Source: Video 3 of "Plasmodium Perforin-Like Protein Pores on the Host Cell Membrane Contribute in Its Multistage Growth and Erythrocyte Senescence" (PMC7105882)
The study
The authors make the central MACPF domain of P. falciparum perforin-like proteins in E. coli (rPMD1 from PfPLP1, rPMD2 from PfPLP2), apply it to uninfected human erythrocytes, and test two small compounds, C01 and C02, designed to target this domain.

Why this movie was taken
It belongs to a live-imaging set in which erythrocytes loaded with the calcium dye Fluo-4 AM received a sub-lytic dose of rPMD2 (50 ng), alone or with a compound. By file order this is probably rPMD2 plus a compound, perhaps C02; the file has no caption, so the exact treatment is unsure. The frames seen are a single grey panel that looks like DIC; no fluorescence is evident in them. The methods give a 100X lens, 37 °C, 1 frame per second, about 30 s recorded before the addition and 10 min in total. The file has 254 frames, so its timing is unsure. No clock or scale bar is visible.

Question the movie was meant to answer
Do the shape and surface of the erythrocytes change during the recording, and if so when and in which cells?

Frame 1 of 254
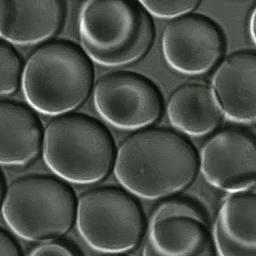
These are uninfected human erythrocytes, cells without nuclei whose shape depends on the lipid bilayer, the spectrin-actin skeleton anchored beneath it, and cell volume. In healthy red cells, calcium pumps hold cytosolic calcium near 100 nM against millimolar levels outside (PMC11787511). Perforin-like proteins can break that barrier: MACPF domains bind membrane, assemble and insert as pores. From other work, calcium entry opens Gardos potassium channels, so the cell loses KCl and water and shrinks. It also activates scramblase and calpain, which disturb lipid asymmetry and the skeleton (PMC4400636), often producing spiculated echinocytes and vesicles. A larger leak would instead swell and lyse the cell. The experiment asks whether sub-lytic rPMD2 triggers such remodelling, and probably whether a compound aimed at the domain prevents it.

At present most cells look intact and unperturbed. Their outlines are smooth, and their strong edge relief argues against ghosts that have lost haemoglobin. Most are round to oval with shallow centres, while a few keep a deep dimple, including the oval cell in the close-up. Two cells at opposite edges are exceptions: one, beyond the large cell, already has an angular, faceted rim and a short pale ridge inside its corner, and the other has a corner and a small notch. Mild crenation may therefore exist before any treatment acts. Where crowded, neighbours flatten or overlap, as deformable cells do. This probably precedes addition, but one frame cannot establish that.

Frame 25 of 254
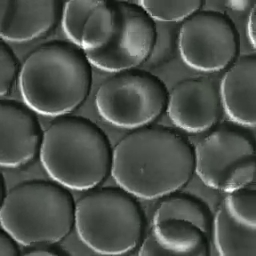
The erythrocytes are being carried and are sliding past one another, but none shows a response in its own membrane. The stacked pair above the dimpled oval cell slides apart while still overlapping, and the small cell beside it loses its overlap with its larger neighbour, leaving a clear gap. Such contacts part easily because red cells lack junctions and adhere only weakly. Different cells move in different directions, so this is local drift, perhaps from convection or fluid added to the dish, though the frames cannot identify an addition.

A bright patch crosses the oval cell and then lies over the cell above it, next to a faint rounded shadow. This is probably an out-of-focus cell floating past, rather than a bleb or pore damage, because the oval cell's dimple reappears intact. No spicules, vesicles, sustained swelling or ghosts appear; fine jaggedness along the rims comes from compression. Volume control and the spectrin skeleton therefore seem to be holding.

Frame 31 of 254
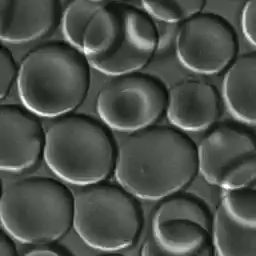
The erythrocytes are still being rearranged passively, with no sign of a membrane response. The body over the cell above the dimpled oval one now looks like another red cell, which supports the earlier guess: its diffuse brightness resolves into a curved rim that continues across its neighbour's edge into the medium. A bleb would belong to one cell's own outline. The cell is probably settling toward the focal plane, although part of the abrupt sharpening in the last frame is a compression refresh.

The oval cell shifts slightly toward the large cell beneath it and keeps its dimple. Other neighbours also press closer, and their sides flatten slightly where they meet, as expected when a deformable spectrin-supported membrane is pushed without a change in volume. No cell clearly swells, shrinks, grows spicules or fades to a ghost. So neither Gardos-type dehydration nor lysis is visible yet, though a small calcium rise would not show in this contrast.

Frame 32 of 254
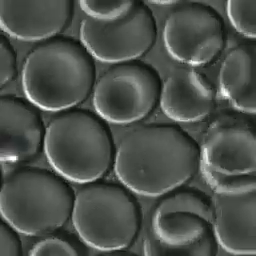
The erythrocyte layer is abruptly and unevenly reshuffled within one frame. The body floating over the cell above the dimpled one is gone, and other cells now lie across several neighbours, so it was almost certainly a separate cell and not a bleb. Even settled cells jump: the dimpled and small cells move by nearly a fifth of their diameter, their larger neighbours by less, and the lower ones hardly at all. Such uneven movement fits fluid pushing loosely attached cells. A companion film of this set (Video_2) has a similar single break, after its frame 33, so this is probably a step in the protocol, most likely the addition after about 30 s of baseline. A pause in recording at that step would look the same.

The settled cells deform with their surroundings. The dimpled oval cell becomes rounder yet keeps its dimple, and the large cell beneath it grows more angular with little change in size. Their spectrin networks are probably yielding elastically at near-constant volume. New bright rims and arcs fall mainly where cells overlap. No spicules, vesicles or ghosts appear, so a pore-driven response is not yet evident.

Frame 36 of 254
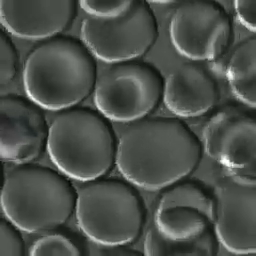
The erythrocytes are still moving passively after the abrupt reshuffle, but more gradually, as expected if a flow is dying away; a recording gap still cannot be excluded. Loosely held upper cells keep sliding. The bright edge over the small cell beside the dimpled one fades and leaves its outline whole, so it probably belonged to an overlying cell. In the stack next to the large angular cell, the brightest point travels along where two rims cross, while a thin margin emerges beside it. This fits two cells slipping across each other better than a growing bleb, although the overlap could hide small membrane changes.

The settled cells creep unevenly: the large cell and those below it move more than the upper ones, closing on the dimpled cell, which becomes slightly more oval again. Its dimple persists, suggesting that its excess membrane area relative to volume is retained and that it has not swollen toward a sphere. No clear spicules, vesicles or ghosts appear, so any early pore or calcium effect remains invisible here.

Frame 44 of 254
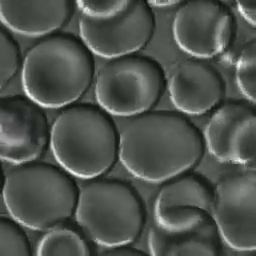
The erythrocytes keep drifting slowly and unevenly, without a sudden second displacement, and their membranes show no active remodelling. The dimpled cell and the large cell beneath it travel together at almost unchanged size, while cells farther below barely move. The large cell's corner softens into a smoother oval, which fits elastic recovery of its spectrin network as local crowding eases; swelling should have enlarged it or flattened neighbouring dimples, yet the dimple next door persists.

In the stack beside the large cell, the upper cell slips farther away, and the bright crossing point dims while the lower cell's outline emerges whole. This strengthens the case for overlap rather than a bleb. A diffuse brightness spreads late over the cell below that stack, probably another cell drifting above it. The mottled interior of one cell at the edge also shifts, but may be overlap or a recording artefact. With no clear spicules, vesicles or ghosts, neither dehydration nor lysis is evident.

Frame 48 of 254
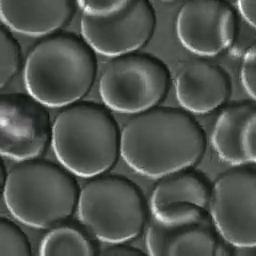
The erythrocytes are still being carried passively, and this part of the layer is loosening. The small cell and the stack move away from the dimpled and large cells faster than those two shift, so the gaps between them widen without visible tethers. This fits weak contact and residual flow. The dimpled cell stretches slightly but keeps its dimple, and the large cell stays about the same size, so neither suggests osmotic swelling.

The diffuse brightness clears from the cell below the stack almost at once, leaving a smooth cell beneath and supporting a passing cell above it. The stack's bright point flares again, travels outward with the upper cell's edge and leaves view, which argues against a bleb on the lower cell. That lower cell has a slightly scalloped rim. Early crenation is possible, but the irregularity was already present and compression roughens it. The mottled edge cell becomes patchier inside while its rim holds; overlap or a recording artefact remains likelier than lysis.

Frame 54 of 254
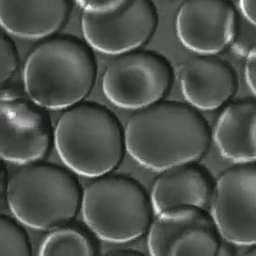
The erythrocytes are still drifting without clear membrane remodelling, and weakly held pairs continue to part. The dimpled, large and small cells all travel the same way; the large cell elongates slightly, and the gap between the small and dimpled cells still widens. Below the large cell, a cell slides off its partner: their broad overlap narrows quickly at first, then slowly, to a thin lens, and both outlines stay whole. The dimpled cell's central depression becomes rounder but remains, so its surface-to-volume reserve seems intact.

The edge cell's bright patch persists and shifts slightly as a second rim appears beside it. An overlying cell or refractile particle is likelier than lysis, which should fade the whole cell.

Two details could be early membrane changes. The small cell has a faint bulge on the side it is leaving, possibly a bleb but perhaps a compression trail. A bright body also spans the gap between two neighbouring cells; it was already present and could be a tether, vesicle or particle. The scalloped rim has not clearly progressed to spicules.

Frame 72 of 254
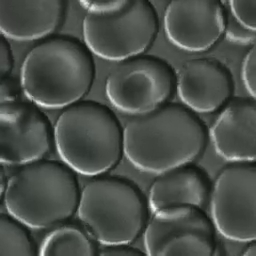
The erythrocytes are still rearranging passively, and one possible membrane change now looks weaker. The bright body between neighbouring cells lengthens into a smooth curved band as an adjacent cell moves in, so it is probably the rim of an overlapping cell rather than a tether or vesicle. The small cell's faint bulge flickers without growing and thins to a few specks in the gap, but does not vanish, so a bleb, attached debris and a compression trail all remain possible.

The small cell now nearly meets the dimpled cell, reversing their earlier separation, while the dimpled cell slides onto the large cell's edge. Its central depression stays sharp, arguing against swelling. A lower cell flattens against its ring-shaped neighbour, as a deformable spectrin-supported membrane should under contact.

The mottled edge cell quickly loses its brightest patch, as a passing particle or cell would explain, but retains uneven internal relief. The scalloped cell stays angular even after its overlying neighbour leaves view. Mild crenation therefore remains possible, though no distinct spicules or ghosts appear.

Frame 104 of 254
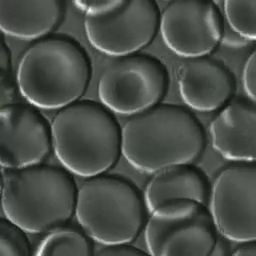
Two erythrocytes at opposite edges of the view still look like candidates for crenation, while most of their neighbours stay smooth. The scalloped cell keeps the three or four facets it has had from the start, but the pale ridge inside its corner lengthens onto its face. The membrane may be bending outward there, or the cell may be turning and showing more of a fold it already had. The mottled cell also has an uneven rim and persistent internal folds, so passing particles no longer explain all of its relief. Local loss of lipid balance or skeletal support could do this, perhaps through calcium entry, but both cells were irregular early on, so neither can be tied to rPMD2.

The dimpled cell drifts away from the small cell and keeps its depression, which argues against marked swelling. The stacked cells slide back into broader overlap. The small cell's faint bulge becomes clearer as the pair separates, changing from parallel streaks to a small loop; compression still competes with a tether, vesicle or debris. No ghosts appear.

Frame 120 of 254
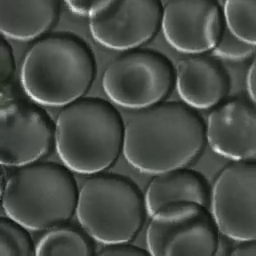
The scalloped erythrocyte now fits an echinocyte better than a flattened or overlapped cell. The ridge inside its corner breaks into rounded spots on its face early in this interval, and these persist while the rim bumps become fewer and the outline rounds up. Crenations projecting from the whole surface would look like this if the cell turned slightly, so the smoother rim need not mean recovery. The mottled cell likewise keeps knobbly relief just inside a rounder rim. Outward membrane bending, perhaps from calcium entry and lipid redistribution, could explain both, but contact with glass, ATP loss or cell age can also crenate red cells.

Most neighbours stay smooth, including the round cell in the close-up, which barely changes size. The dimpled cell lengthens but keeps its depression. The small cell drifts back toward it and becomes slightly narrower, perhaps by tilting; its faint loop travels with it, favouring an attached vesicle or bleb over a compression trail, though not conclusively. No ghost appears.

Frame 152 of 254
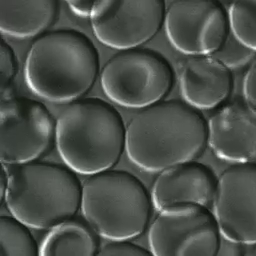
Most erythrocytes keep smooth rims and a stable size, while other cells move onto them and change their apparent relief near the end of this interval. The clearest case is the small cell. It stays nearly smooth until the rim of the overlapping pair reaches it, then within a few frames gains a curved fold across its face, with specks where the rims cross. Its dark margin can be followed across the other cell's pale rim, so two overlapping membranes explain the fold better than buckling with vesiculation. Its faint loop lies across a thin gap from the rim, weakening the attached-bleb reading.

The shading in the shallow centre of the round cell in the close-up deepens without any change in diameter. Together with the dimpled cell's broader, persistent depression, this argues against swelling, though tilt, focus or a cell passing above could contribute. A diffuse glow appears on the mottled cell and begins to reach its neighbour, so an out-of-focus cell is likelier than a bleb. The lower cell near the edge becomes angular and shows a dark fold, perhaps where another cell meets it. The scalloped cell keeps its spots and rim bumps, supporting persistent crenation, whose cause remains unresolved. No ghost appears.

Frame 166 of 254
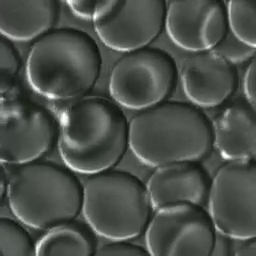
A second body probably settles over the round erythrocyte beside the mottled cell. The glow that had lain on the mottled cell leaves it, bright material appears in the gap between them, and within a few frames a curved band forms across the round cell, then sharpens into a cup-like arc. Bright material reaches beyond the round cell's rim on the mottled side, and a thin arc appears just outside the rim facing the dimpled cell, while the lower outline and diameter hold. An overlying cell coming into focus would produce all of these; a sudden stomatocyte-like infolding would not place edges outside the cell. A smaller mark near the adjoining rim of the cell above may belong to the same body or to another arriving with it.

With the glow gone, the mottled cell shows finger-like relief inside its upper rim, strengthening the case for its own crenation. The scalloped cell keeps its ridge and rim bumps. The small cell's fold fades and its rim specks diminish as its overlap with the neighbouring pair lessens. The dimpled cell rounds up but keeps its depression, arguing against marked swelling, and no ghost appears.

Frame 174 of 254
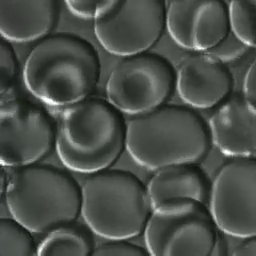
Overlapping cells now spread across both the round erythrocyte and the one above it. In the upper cell a faint arc enters from the shared contact within a few frames, then strengthens into a dark, hollow-looking centre with a pale crescent, while that cell's outline and diameter hardly change. The round cell's cup widens toward a ring, and the bright strip between them dims and spreads. A thin lens also appears just inside the dimpled cell's rim where it faces the round cell, as if the body lying across the round cell extends far enough to overlap this neighbour too. One or two biconcave cells coming to rest would explain these linked changes. Local inward bending (a stomatocyte-like change) could mimic the upper cell's hollow alone, but not the lens next door. Stable diameters argue against marked swelling.

Elsewhere, overlaps broaden as stacked cells slide. The scalloped cell keeps its rounded surface spots and rim bumps, and the mottled cell its finger-like relief, so both still look crenated. The bright knob on the rim of the smooth cell below the mottled one, seen on and off before, lies where another cell or debris meets it, so a vesicle is less likely. The dimpled cell keeps its depression, and no ghost appears.

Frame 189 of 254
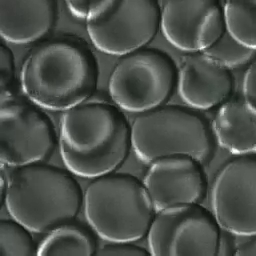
A biconcave erythrocyte probably slides across the upper cell: the hollow travels from the shared contact to the centre of that cell's face and becomes a complete ring around a dark depression, while the upper cell's own outline and diameter hold. Most of this happens in the first two-thirds of the interval, after which the ring edges farther from the contact and a dark margin thickens beside the opposite rim. A dimple would have to cross the upper cell's whole face to look like this, so overlap is likelier, though a shifting dimple cannot be excluded. The round cell keeps its cup near its original place, so a second cell probably lies there; the lens on the dimpled cell's rim, clear early in the interval, supports this. Marked swelling remains unlikely.

The bright strip between them clears, and the mottled cell's finger-like relief largely fades with it, so focus or overlap contributed to that relief. The scalloped cell keeps its spots and rim bumps. The smooth cell's bright knob no longer sits on its rim, favouring debris or a neighbour's edge over a vesicle. Stacked pairs slide apart, one cell moving onto the large cell's edge; no ghost appears.

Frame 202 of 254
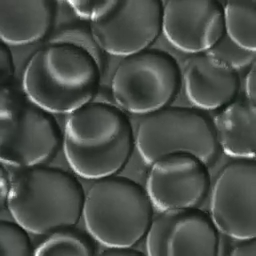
A second erythrocyte slides off across the upper cell. Its ring quickly opens into a cup, and as the cup moves away from the round cell, a pale crescent with its own dark margin emerges beyond the upper cell's opposite rim. Cup and crescent probably mark the two edges of one smooth, similar-sized cell, while the upper cell's outline barely changes, so overlap explains the relief far better than a dimple or stomatocyte-like bend. The round cell's cup flattens toward their contact, pale material persists outside its rim, and the lens on the dimpled cell's facing rim returns, suggesting another overlapping cell there.

Elsewhere, the pair near the large cell parts: their thin lens disappears, both outlines stay whole and the freed cells become rounder, consistent with elastic recovery. One of them now lies across the large cell's edge. The dimpled cell keeps its depression, arguing against marked swelling. The scalloped cell retains surface spots. The small cell's curved fold and rim specks again accompany its overlap with the neighbouring pair, and a bright knob reappears on the smooth cell's edge where debris or another cell meets it. No ghost appears.

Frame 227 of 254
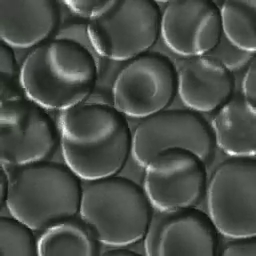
The erythrocytes keep sliding over and pressing on one another, and this interval strengthens the overlap explanation for the upper cell's cup. The large cell above drifts toward the pale crescent beside it, and a narrow, bright-edged lens appears early and then sharpens where they cross, as two separate cells should produce. The upper cell's cup becomes more angular while its own outline barely changes; the round cell's cup also persists.

The smooth cell below the mottled one loses its bright knob gradually and regains an even rim, favouring debris over a vesicle. That cell and its neighbour yield where the ring-shaped cell pushes in, as deformable membranes do at constant volume. The small cell's rim specks merge into a short arc beside the pair, again suggesting overlap.

The dimpled cell's depression persists with a sharper, hooked edge, so marked swelling remains unlikely. The scalloped cell keeps its surface spots, consistent with persistent crenation. Faint tinting over the mottled cell is too compression-prone to read as Fluo-4. No ghost appears.

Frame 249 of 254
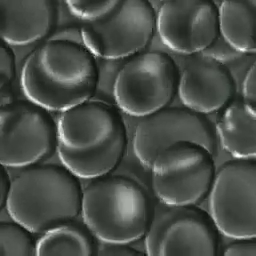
Most erythrocytes keep their outline and size, but out-of-focus bodies appear to move over several of them near the end, changing their internal relief. On the smooth cell beside the ring-shaped one, brightness enters from the rim facing the stacked cell and grows over about five frames into a bright patch. Another patch appears on the dimpled cell a little later, while its hooked edge gives way to a broader shaded hollow, and a large cell near the top brightens too. Diffuse glows seen earlier in this layer came from drifting cells, so passing cells are the likelier cause; dimple reshaping is possible, but marked swelling is not supported.

The scalloped cell's rim and surface spots dim, then brighten together from about the middle of the interval. A small change in focus or tilt would do that, so this confirms that its crenation persists but not that it progresses. The mottled cell loses its bright, tinted patch and keeps a faint ridge inside a smooth rim; part of its earlier relief was probably overlap or artefact, though mild crenation remains possible. The small cell's fold and rim arc clear as the overlapping pair moves off, leaving a smooth face, which argues against lasting vesiculation. The cups in the upper and round cells become rounder and more closed, fitting shifting overlap. No ghost appears.

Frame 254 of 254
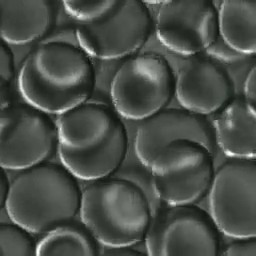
The smooth erythrocyte beside the ring-shaped one now shows a curved band around a faint hollow, formed as its bright patch spreads and dims over about four frames. Its rim and diameter hold, so a cell settling over it fits better than swelling, a bleb or a reshaped dimple. The dimpled cell's patch sharpens into a hook while its hollow stays dark. The large upper cell's brightness fades almost at once, and the cell beyond it gains a dark curved band inside its rim as its earlier lens narrows, as another sliding overlap would produce. These changes differ in form and timing, which points to passing cells rather than a shared membrane response.

The scalloped cell keeps its spots and rim bumps and remains the only convincing crenated cell; it was irregular early, so rPMD2 need not be the cause. Most others end smooth, dimpled or overlapping, and no ghost appears. In a companion film of this set (Video_1), nearly every cell brightens with Fluo-4 and then grows spicules that project beyond its rim; nothing comparable happens here. Thus no widespread dehydration, vesiculation or lysis is evident, but because neither film's treatment is confirmed, this cannot show that a compound protected these cells.

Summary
Human erythrocytes keep their shape through a lipid bilayer tied to a flexible spectrin-actin skeleton, controlled volume and pumps that hold calcium low. From other work, raised calcium can quickly crenate them (PMC10113305) and shrink them, whereas a larger leak swells and lyses them.

At frame 1 the cells are intact and mostly smooth, though one at the edge is already faceted, with a pale ridge inside its corner, and another is slightly notched. Loose cells drift, then all shift abruptly and unevenly at frame 32. A companion film (Video_2) breaks similarly after its frame 33, so this is probably the addition step. Cells then slide, overlap, flatten on contact and round up again, probably elastically.

The faceted cell's ridge lengthens by frame 104 and separates into surface spots by about 112; both facets and spots last to the end. Cup-like relief appears in two neighbours between about 156 and 174 and persists, changing form, as other cells slide across them. New relief appears in other cells at 245-254. The dimpled cell keeps a depression. No ghosts appear.

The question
The movie answers partly. Shape and surface do change, but mostly through movement, contact and overlap. The only convincing surface change is in the scalloped cell: faceted from frame 1, its ridge spreads onto its face by 104 and reads as spots from about 112. That could be slow crenation or the cell turning. The round and upper cells gain internal cups between about 156 and 174, still present at 254, but edges outside their outlines and a lens on the dimpled cell show that other cells lie across them. The smooth cell beside the ring-shaped one changes relief at 245-254, probably for the same reason. Five outlined cells end within about 8% of their starting area. I see no widespread crenation, swelling or lysis. In companion Video_1, by contrast, Fluo-4 rises in nearly every cell and spicules follow, so such a response would have been recognisable here. No Fluo-4 signal is visible in this file, but it may not have been displayed. Without confirmed treatments, these results cannot be assigned to rPMD2 or to a compound's protection.

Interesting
One erythrocyte looks crenated while most neighbours stay smooth. It was irregular from the start, so it may be older or low in ATP rather than responding to a pore. I am fairly sure of the mild crenation, but not that it progresses, nor of its cause. Tracking Fluo-4 and shape in single cells sorted by age, with buffer-only controls and calcium-free medium, would test this.

Almost all cells lack the spicules that spread through Video_1. A blocked pore, an inactive or too dilute protein preparation, or too short a recording could each explain this. My confidence in the difference is high, but low in any one explanation. Matched films of rPMD2 alone, compound alone and both, on one time base with Fluo-4 shown, would separate them.

Touching cells repeatedly slide apart with intact outlines and no confirmed tethers. Phosphatidylserine exposure after calcium entry can promote adhesion, so this could mean little scramblase activity. I am confident of the sliding, but weakly of that inference. Annexin V imaging with pairwise adhesion measurements, using a calcium ionophore as positive control, would test it.

